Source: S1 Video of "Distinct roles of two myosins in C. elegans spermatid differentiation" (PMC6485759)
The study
The authors dissect spermatocytes, the cells that give rise to sperm, from adult C. elegans males, keep them alive in an optimized culture medium, and film them to examine how they divide and differentiate and how this is controlled.

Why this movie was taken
It is part of the basic description of control cells, with no drug treatment. The cells come from him-5 males, the control strain, used because it yields many males. The first frame shows two connected secondary spermatocytes. There is one panel, in greyscale differential interference contrast (DIC), which shows surface relief and texture; there is no fluorescent marker or stain. Images were taken every 10 s for 2 h, with playback at 10 frames per second; some frames in the file may be repeats. The printed clock runs from 0 to 01:59:40. Focus was adjusted during filming to follow the middle of the cells, so some focus changes are not biological. Culture was probably at 20 °C, but the caption does not say. Scale bar 5 µm.

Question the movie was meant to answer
What changes in shape, number, size and texture do these connected cells go through in culture, when, and where?

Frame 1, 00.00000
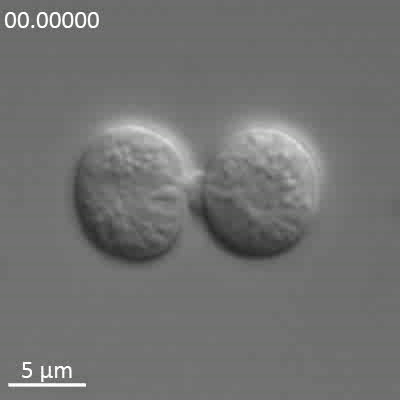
These two secondary spermatocytes are the products of meiosis I, still joined because their cytokinesis left a cytoplasmic bridge, seen here as the short neck between them. In C. elegans, each such cell normally goes through meiosis II without another round of DNA replication, giving two haploid chromosome sets. Spermatids then bud from a central residual body. From other work, spermatids keep the chromatin, centrioles, mitochondria and fibrous body-membranous organelles (FB-MOs, which store major sperm protein), while the residual body takes ribosomes, actin, tubulin, and much of the ER and Golgi. A pair like this could therefore yield four spermatids. The film tests whether isolated cells can complete this program in culture, without the gonad, and shows its order and timing.

At the start, both cells are between divisions or early in meiosis II: each is rounded, about 7–9 µm across, with no second furrow and no buds. Their organelles are not yet sorted, as granules, probably mitochondria and FB-MOs, are spread through much of each cytoplasm. Smoother central zones exclude these granules and may hold the chromosomes or a forming spindle, but unlabelled DIC cannot settle the meiotic stage. The bridge looks continuous with both cells, though cytoplasmic exchange through it is not shown.

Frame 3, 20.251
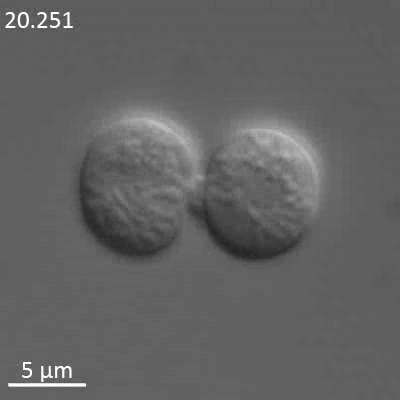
Neither cell has moved detectably further through meiosis II, which is unsurprising if the clock reads about 20 s, two imaging intervals. Both keep their rounded shape and size, with no furrow or bud, and the bridge still joins them. The cell with the changed interior has moved by about 0.6 µm, but mostly sideways rather than toward its partner, so the bridge has not contracted to pull it in; the partner hardly moves.

Inside that cell, granular organelles now appear in oblique streaks on one side of the smoother middle zone. Short parallel streaks were already present near the bridge, so some order existed earlier. Organelles, perhaps mitochondria or FB-MOs, may be aligned along microtubules, but slight rolling or refocusing could equally have brought another layer into view, and the opening image is too coarsely compressed for a fine comparison. The partner keeps its smooth centre ringed by granules, so this organelle-excluding region persists, consistent with a chromosome or spindle area. Organelles remain unsorted between future spermatids and residual body.

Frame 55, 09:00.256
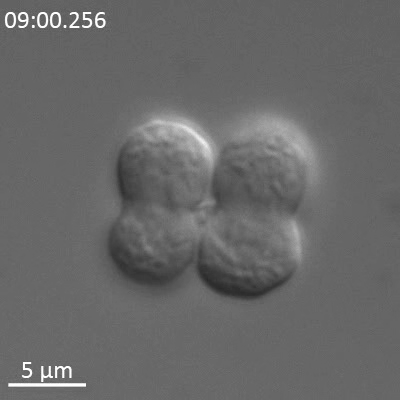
Both spermatocytes have entered the division phase of meiosis II, each stretching to roughly 10–12 µm and cleaving across its middle. The leading cell had a shallow waist by about 2 min, which deepened mainly after 6 min. Its partner stayed round until about 6 min, then elongated and furrowed within about 3 min, so the two nearly converge. Their division axes lie side by side, with the old bridge between the furrows.

The force probably comes from an actomyosin ring at the equator, while anaphase spindle elongation may help lengthen the cells. Organelles divided into two sets before the furrow was deep: by about 1 min the leading cell had a granular rosette in one half, a smooth band across its middle and more granules beyond it, while the partner kept a ring of granules around a smooth centre for minutes longer. In the same study's MitoTracker-stained control, a ring of mitochondria splits into two polar sets just before furrowing, so many of these granules are probably mitochondria held around the spindle and its asters. The leading cell was therefore probably ahead in anaphase, though chromosomes are not resolved. The waists remain about 5 µm wide: four lobes, but no separated cells or distinct residual body yet.

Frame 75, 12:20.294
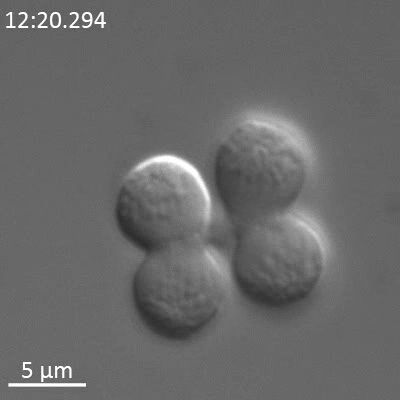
Both cells have pressed on with meiosis II cleavage, turning their broad waists into narrow necks between two nearly spherical daughters. The necks are now about 3–4 µm wide, down from roughly 5 µm, and each daughter is about 6 µm across. The furrowing cells remain about 12 µm long and the two divisions are now at a similar stage. Continued constriction by an actomyosin ring is the likely cause, with cortical tension rounding up the lobes.

Granular organelles remain toward the outer parts of the daughters, while smoother cytoplasm lies beside each neck. This could be early spindle-guided sorting, but organelles still fill much of each lobe, and no central residual body has formed.

One dividing cell tipped out of focus at about 10–11.5 min and swung back, so its brief blurring was not shrinkage. It then slid along its partner, yet material still links the two furrows, suggesting that the old meiosis I bridge persists.

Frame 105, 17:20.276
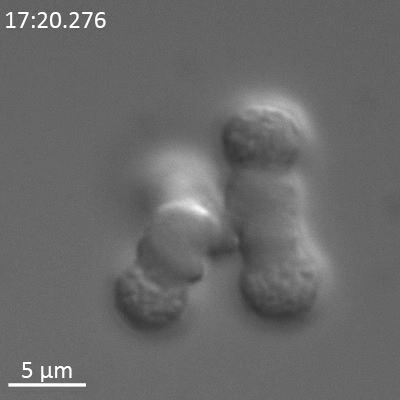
Both cells have switched from cleaving to polarizing, and central residual bodies are forming where their meiosis II furrows had been. In the more fully focused partner, the neck widened by about 14:40 and was gone by 15:40, leaving a smooth segment about 5 µm wide; the cell lengthened from about 12 to 13–14 µm. Granular organelles, presumably mitochondria and FB-MOs, have withdrawn into caps at the poles. One cap's border sharpened by 16:40, the other's by 17:20, which confirms the early sorting I suggested.

In the leading cell, tilting hides the furrow's own fate. The bridge, which had met its furrow, now joins a bulging smooth middle, so the midline has widened into residual body there too. New constrictions separate that middle from a granular bud about 4.5 µm wide; the other end is out of focus, so its sorting cannot be judged. The old bridge links the two smooth regions.

In the same study's myosin II control movie, the equatorial myosin is not lost at this step but spreads outward along the lengthening midsection. Regression here is therefore probably expansion of the residual body driven by that spreading cortex, as proposed for C. elegans [PMC8021524], rather than simple relaxation of the ring. The lobes I called daughters were not heading for separation at the midline.

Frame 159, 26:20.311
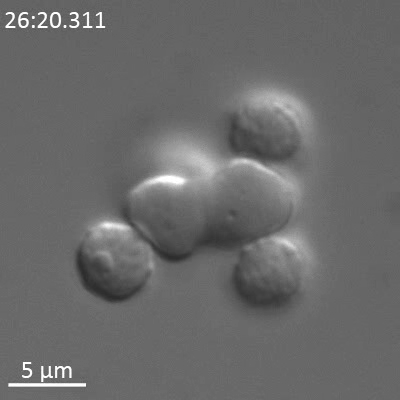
The two cells are budding off their spermatids and pooling what is left. At 17:20 the fully focused cell was still a broad column. By 18:40 notches had formed where its smooth middle met each granular cap. Most narrowing was over by about 22:00, and refinement since has been slower. Three rounded spermatids now abut smooth residual cytoplasm: the two from the focused cell are about 4.5–4.7 µm across, and the lateral one, from the leading cell, is slightly larger at about 5.1–5.3 µm. A blurred body behind the leading cell's residual lobe is probably the fourth. DIC cannot exclude thin remaining connections, so complete separation is unproven.

The two residual bodies rounded up, and the bridge between them broadened from under 2 µm to about 4 µm, giving a bilobed mass roughly 11 µm long. Cortical tension probably opened this persistent meiosis I connection. Constriction at the spermatid borders is likely the work of myosin VI with actin, which in the study's control movie gathers in rings exactly there, as in the published model [PMC8021524].

Granules remain in the spermatids, so sorting has held. A compact raised body about 1 µm wide shows in the lateral spermatid by 25–26 min, perhaps its condensed nucleus. From about 22:20 a small pit, perhaps a vacuole or stray organelle, appears in one residual lobe.

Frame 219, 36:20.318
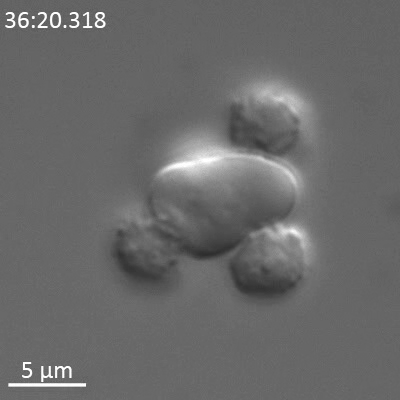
The two residual bodies are merging into one, as the meiosis I bridge opens until it no longer forms a neck. A clear waist remained at about 31 min, then filled in mostly after 33 min, leaving a smooth ovoid about 9.4 µm long and 6.5 µm wide where a bilobed mass of nearly 11 µm had been. Cortical tension, rounding a shared cytoplasm, probably drives this. The spermatid at the shortening end moved inward by about 2 µm and stayed in contact, so adhesion or a thin tether may still hold it.

The spermatids have not pooled with this mass, and from about 29:40 their outlines grew knobbly. Membranous organelles settling beneath the plasma membrane could cause this, as could cortical ruffling or shrinkage. Because one spermatid also drifted out of focus, its apparent narrowing is unreliable. No pseudopod has formed, so nothing indicates activation. The fourth presumed spermatid remains hidden behind the residual body.

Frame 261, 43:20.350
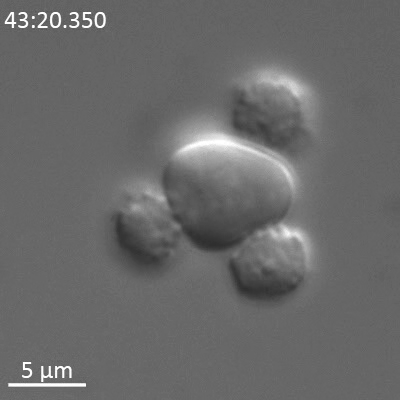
The fused residual body is still rounding up, now as a single cytoplasm with no trace of the meiosis I bridge. Its length falls from about 9.4 to 8.3 µm while its width grows from 6.5 to about 7.1 µm. The shallow dent left on one flank fills by about 38:40, and slower rounding follows. Shortening matched by widening, with a projected area that hardly changes, fits cortical tension reshaping a roughly constant volume better than shrinkage, although the third dimension is unseen.

One spermatid first follows the shortening end inward, then shifts about 1 µm along the residual body's flank, mostly after 41:00, yet stays against it. That suggests adhesion or a flexible tether, with passive repositioning as the surface rounds more likely than crawling. The small inclusions near this contact fade by 43:20, perhaps through rotation or refocusing rather than loss.

All three visible spermatids remain granular, knobbly and about 4.5 µm across, without pseudopods, so they have neither rejoined the residual body nor shown activation. The presumed fourth remains unresolved.

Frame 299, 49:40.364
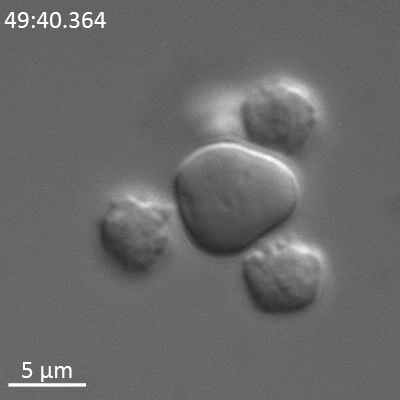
The spermatids are coming free of the residual body, the last step in shedding leftover cytoplasm. Two spermatids that had touched its lower flanks moved outward. The lateral one opened a gap of about 0.5 µm after roughly 47:20, and the other opened a narrower gap mainly after 48:40. Loss of adhesion or a broken tether followed by passive drift is likely, since neither shows a pseudopod. A small projection on the lateral spermatid points back toward the residual body and could be a tether remnant, though it may be just another surface knob.

The residual body hardly shortens further, from about 8.3 to 8.0 µm, so most rounding is over. Its dented flank straightened as the adjoining spermatid left, consistent with contact having indented it.

From about 46:40 a blurred body emerges from behind the residual body, next to the third spermatid. It is probably the fourth spermatid, strengthening the expected count of four, but its defocus hides whether it is attached. Granules remain in the three focused spermatids.

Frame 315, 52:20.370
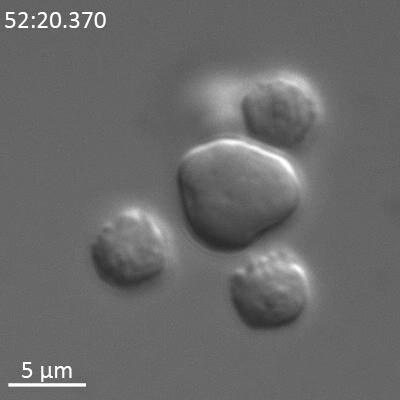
Two of the spermatids now sit clear of the residual body, so shedding looks complete for them at this focus. The lateral one moved about 1 µm and now lies more than 1 µm away. Its projection disappeared between 50:00 and 50:40 as its surface pattern turned, so a broken or retracted tether and a knob rotated out of view both remain possible. The lower spermatid moved outward, partly returned, then moved out again. This back-and-forth fits loose cells jostled by the medium better than crawling, and neither shows a pseudopod.

The residual body stays near 7.8 by 7.2 µm but grows more angular, and its lower flank turns slightly concave although the spermatid there has left. That weakens my earlier inference that contact alone indented it; uneven cortical tension or rotation may contribute.

The third spermatid still abuts the residual body, and the presumed fourth remains out of focus. The focused spermatids are still granular and 4.5–4.7 µm across, with no sign of shrinkage.

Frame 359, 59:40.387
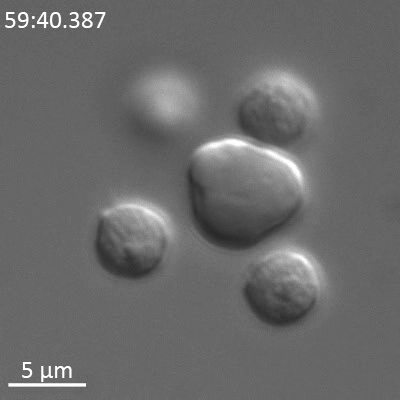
The spermatids are maturing at their surfaces while the fourth comes clear of the cluster. The lateral and lower spermatids were still knobbly at 54:40, then smoothed, mostly by about 57:20, and stayed smooth apart from a small corner on the lateral one. The third stayed rough over the same minutes. Smoothing in two separate cells but not their neighbour makes simple refocusing of the whole field unlikely, though rolling and small depth changes may contribute. Cortical ruffles may be relaxing. In other work, membranous organelles dock at the spermatid membrane as fibrous bodies disassemble and release major sperm protein [PMC8299296], which could accompany this change but cannot be seen here. Neither cell has a pseudopod.

The presumed fourth spermatid slid from behind the third, hovered near the residual body's flank until 58:40, then moved about 3 µm away within a minute. This reversal suggests passive drift, and the separation supports a yield of four, although defocus hides any tether.

The residual body compacts to about 7.3 by 7.1 µm as its concave flank straightens. Its length shrinks without matching widening, and its projected area falls by roughly 6%, so it either thickens along the unseen axis as it rounds or loses a little volume. The third spermatid remains beside it.

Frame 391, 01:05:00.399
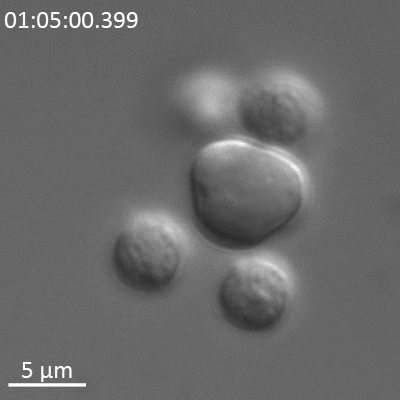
The spermatids now behave as resting cells, and no new developmental step is evident. The lateral and lower ones finish about 1.5–2 µm from where they started, after repeated reversals. The lower cell approaches the residual body around 01:03:20, then moves off again. These paths, with no pseudopods, support passive jostling over crawling, but neither cell strays beyond about 2 µm, whereas a freely diffusing sphere of this size would typically travel several micrometres in five minutes. Weak adhesion or a flexible tether may therefore still restrain them. The presumed fourth spermatid drifts about 3 µm back toward the third, so its earlier departure was not lasting; its defocus still hides any connection.

Both cells keep largely smooth outlines, so the earlier surface smoothing has held. Compact raised spots come and go inside them, most clearly in the lateral cell at 01:01:20. One may be the condensed nucleus, or an organelle cluster, turning through focus.

The residual body stays about 7.2 by 7.1 µm, with only slightly softer contours, so its rounding has nearly stopped. The third spermatid still abuts it.

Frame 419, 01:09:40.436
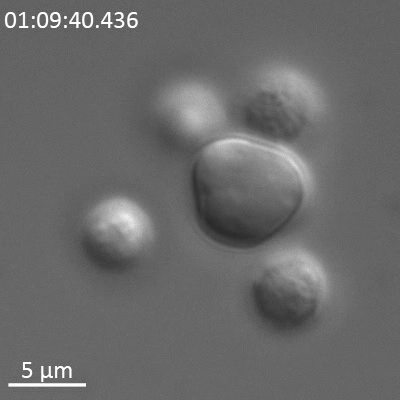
The spermatids stay quiescent while the residual body makes only minor contour adjustments, so this is still the resting state after shedding. The residual body holds at about 7.2 µm across, with its blunt lower corner a little softer, consistent with the tail end of tension-driven rounding.

The lateral spermatid carries a small surface point, clear from 01:06:00 to about 01:07:40, that swings by roughly 30–45° around the cell's edge and then fades from the outline. The cell is therefore probably rolling, which favours my earlier idea that a projection can simply rotate out of view. The point faces away from the residual body at first, so it is not a taut tether. It could be a tether scar or a cortical peak, but it does not extend as a pseudopod would.

The lateral cell ends about 2.4 µm farther out, then leaves focus. The lower cell drifts about 2 µm alongside the residual body. The presumed fourth spermatid shuttles between the residual body's flank and the third, again suggesting passive motion.

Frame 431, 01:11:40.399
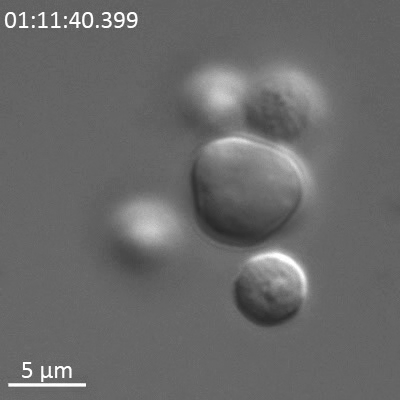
The spermatids remain at rest, and neither they nor the residual body takes a new developmental step. The residual body holds at about 7.2 by 7.1 µm and stays in focus, while the lower spermatid comes into focus by 01:10:20 and the lateral one stays blurred after leaving focus. These cells are therefore changing depth independently, as separate cells would, rather than all being refocused together.

The sharper view shows a nearly spherical lower spermatid, about 4.6 µm across, with a smooth edge and no pseudopod. This supports real surface smoothing over a mere loss of focus. A small central feature among the granules persists as the cell moves. It could be the condensed nucleus, ringed by mitochondria and membranous organelles, but DIC alone cannot identify it.

The lateral spermatid drifts about 2 µm back toward the residual body, again reversing its departure, and the presumed fourth edges toward the third. Passive motion remains likelier than crawling.

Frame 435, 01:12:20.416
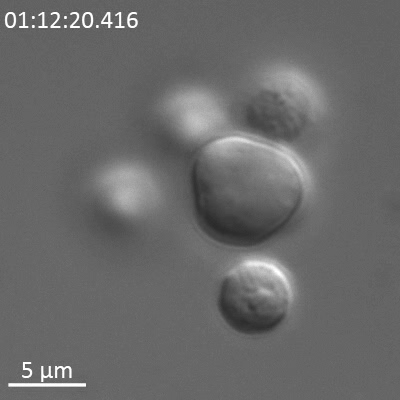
The spermatids keep wandering without any new developmental step, and their motion is small enough for thermal jostling to explain it without crawling. In 40 s the lateral spermatid moves about 2.5 µm, first outward and then along the residual body's side. The presumed fourth moves about 2 µm off the third, mostly after 01:12:00, and the lower one moves about 1 µm. A free sphere of 4.6 µm in a watery medium would be expected to diffuse a few micrometres in that time, less near the glass, so the lateral cell could be free, while the lower one moves less than a free cell would and may be loosely held. The differing directions also argue against one shared current, and no pseudopod is visible.

The third spermatid and the residual body barely move. The residual body probably sticks to the glass, while the third spermatid may be held by adhesion or a remaining tether, so its shedding is still unproven.

The lower spermatid stays round and smooth, with its central feature still among granules. The residual body remains about 7.2 by 7.1 µm.

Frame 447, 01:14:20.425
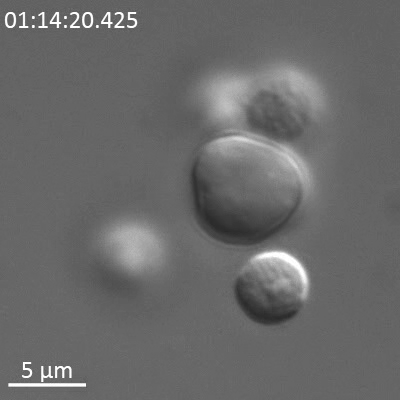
The spermatids remain arrested after shedding, and still show no pseudopod. Known from other work, male spermatids normally wait like this until an extracellular signal such as the seminal protease TRY-5 activates them, and this culture probably supplies none.

The lateral spermatid moves about 3 µm alongside the residual body, mostly in the first 40 s, then hovers with small reversals and ends nearly 4 µm from its start. The presumed fourth moves toward the third, backs off, then returns to overlap it in projection. Such unsteady paths again fit passive diffusion.

The lower spermatid comes close to the residual body at about 01:13:00, then withdraws and shifts sideways. It therefore neither sticks nor is reabsorbed, though actual contact is uncertain. It stays smooth and about 4.7 µm across, while its central feature becomes less distinct, probably through rolling.

The third spermatid stays in place beside the residual body, so an attachment remains plausible. The residual body holds at about 7.1 µm across, with no further compaction.

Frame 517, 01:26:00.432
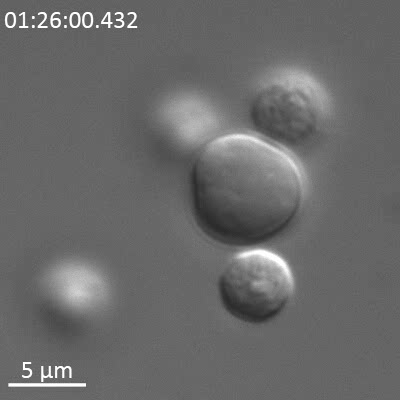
The spermatids remain quiescent after shedding. None has a visible pseudopod, so nothing suggests activation, although two cells are too blurred to judge fine shape. The lateral spermatid is the most mobile: it hovers until about 01:20, then jumps roughly 3 µm, and moves another 6 µm after 01:24. Its gap from the residual body widens from about 2.6 to nearly 7 µm, further evidence that it has been shed.

The lower spermatid wanders within about 2 µm, and the fourth shuttles between the third and the residual body's flank. Over nearly 12 min, free diffusion would carry such cells farther, and the lower cell's typical displacement is about 0.9 µm whether taken over 40 s or 5 min, the mark of confinement. Weak adhesion or a flexible tether could hold it, with drag near the glass slowing it further.

The third spermatid stays beside the residual body, though its altered granule pattern suggests slight rolling or a depth change. The lower cell stays 4.7 µm across, and its central feature reappears, favouring rolling over loss. The residual body holds at 7.1 µm, without swelling or fragmenting.

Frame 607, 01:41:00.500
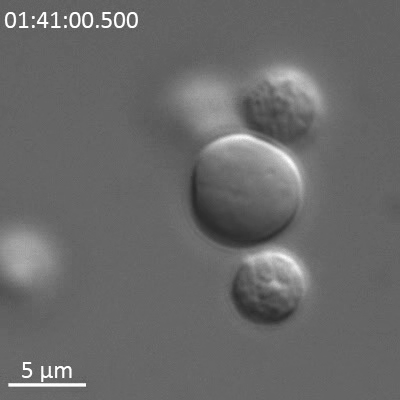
The system remains in its resting state, with no new developmental step over these 15 minutes. The lower spermatid is still round, about 4.7 µm across, and has no pseudopod. Its compact central feature persists among coarser-looking granules, so it is probably a stable structure such as the condensed nucleus. The coarser relief could come from rolling or refocusing, so it is not evidence of activation.

The lateral spermatid moves about 5 µm by 01:28:40, then hovers at the edge of view, leaving a gap of about 9 µm from the residual body. The fourth spermatid overlaps the third in projection at 01:33:20, returns by 01:36:00, then approaches again. This repeated confinement favours weak adhesion or a flexible tether over free diffusion for the fourth.

The third spermatid shifts only about 0.4 µm beside the residual body's flattened flank, so it may still be attached. The residual body stays smooth, intact and 7.1–7.3 µm across, showing that organelle segregation is stable.

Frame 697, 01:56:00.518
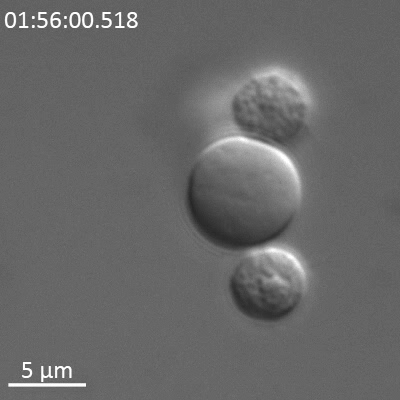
The system stays at rest: four presumed haploid spermatids have been made, and neither they nor the residual body takes a new step. The lateral spermatid comes about 3 µm back toward the residual body by 01:43:20, then drifts outward. It slips out of the field at about 01:52:00, shows briefly at the edge around 01:54:40 and goes again. It has left view rather than died, and its reversals again fit passive motion.

The lower spermatid, by contrast, wanders within about 1 µm and ends almost touching the residual body in projection. Free diffusion would carry it farther, and its excursions are about half what they were before 01:41, so weak adhesion to the glass or the residual body probably holds it more closely. It remains round, about 4.7 µm across, without a pseudopod, and its central feature persists.

The third spermatid slides gradually about 0.7 µm along the residual body's flank, so any attachment there is flexible. It now overlaps the blurred fourth more. Now well focused, its surface still looks bumpy, unlike the smoother lower cell. The residual body stays smooth and intact, about 7.2 µm across.

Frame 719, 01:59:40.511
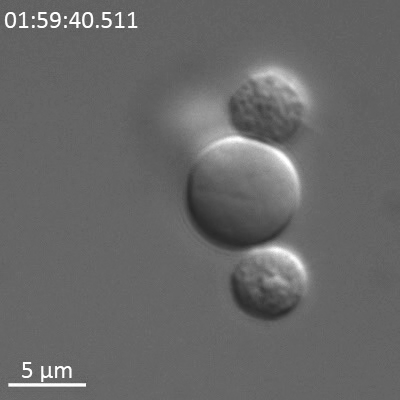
The system ends the film at rest, with no new developmental step. The fourth spermatid, still blurred, edges out from behind the third by 01:58:00, slips back, then moves about 1.5 µm along the residual body's flank after 01:59:00. This repeats its earlier shuttling, so weak adhesion or a flexible tether still fits better than crawling. The lower spermatid shifts about 0.5 µm at 01:58:40 and returns within 20 s, as a loosely held cell would. It stays round, with its central feature intact.

The third spermatid stays beside the residual body, so its shedding remains unproven. A faint thin spike on its outer edge could be a tether remnant or adhering material; it lacks the broad form of a pseudopod. The residual body remains smooth and about 7.2 µm across.

Overall, this pair cleaved, regressed its furrows, sorted organelles and budded within about 25 min, and its residual bodies then merged. The cells thus reached an apparently stable, unactivated spermatid state without the gonad.

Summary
Two secondary spermatocytes, still joined by their meiosis I bridge, entered meiosis II cleavage. The leader had a shallow waist by about 2 min, its partner by about 7 min, and both had narrow necks by 12:20. An actomyosin ring probably drives this. The furrows did not finish: the focused one had regressed by 15:40, and a smooth residual body expanded in its place. Granules, presumably mitochondria and FB-MOs, withdrew into polar caps by about 17 min, leaving smooth central cytoplasm. New constrictions then formed at the cap borders, and by about 22–26 min had pinched out granular spermatids. The bridge widened and the two residual bodies merged by about 36 min, then slowly rounded, probably under cortical tension. From 47 min spermatids came clear of this shared residual body, and two smoothed by about 57 min. From about an hour onward, none visibly took another step; no pseudopod was seen. In vivo, male spermatids normally activate after a seminal signal [PMC3219595], probably absent here. Division, sorting and budding therefore ran without the gonad.

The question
The movie answers it partly, and clearly for the main sequence. Two round cells of 7–9 µm (frame 1) stretched to 10–14 µm and furrowed (9:00–12:20), then polarized (17:20). By 26:20 they had become a bilobed residual mass with three granular spermatids of about 4.5–5 µm and a blurred fourth, which stood apart by about 57 min. The residual body went from a bilobed 11 µm to a rounded 7.2 µm, first by fusion and rounding at nearly constant projected area; a later 6% fall in area (52:20–59:40) could be thickening out of view or slight volume loss. Texture went from mixed granules to granular spermatids beside smooth cytoplasm. DIC does not resolve chromosome segregation, organelle identity or remaining tethers. The third spermatid never clearly detached, and the lower one stayed confined near the residual body.

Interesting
1. The two residual bodies became one as the meiosis I bridge opened, after the focused meiosis II furrow regressed. In the study's control movies, myosin II is not lost from the midline but spreads along the expanding residual body and lingers at the opening bridge, while myosin VI gathers at the spermatid borders. The fusion is clear and recurs in those controls; what opens the bridge is a guess. Cutting the cortex beside the bridge by laser, or inactivating myosin II after furrow regression, would test whether tension does it.

2. The partner began furrowing about 5 min late, yet the cells were at a similar stage by 12:20. Signals shared through the bridge could synchronize them, but with one pair, chance or viewing angle could explain it. Only one of the two cells normally inherits the X chromosome [PMC9713428], which might also cause the delay. Comparing delays in bridged, severed and unrelated cells, with the X marked, would help.

3. Spermatids grew knobbly from about 29:40, and two smoothed between 54:40 and 57:20 while the third stayed rough, even when well focused at the end. Cortical relaxation could be responsible, or membranous organelles docking as fibrous bodies disassemble [PMC8299296]. Confidence is moderate, since rolling and focus contribute. Z-stacks with membrane, FB-MO and major sperm protein markers would show whether smoothing accompanies fibrous body disassembly.

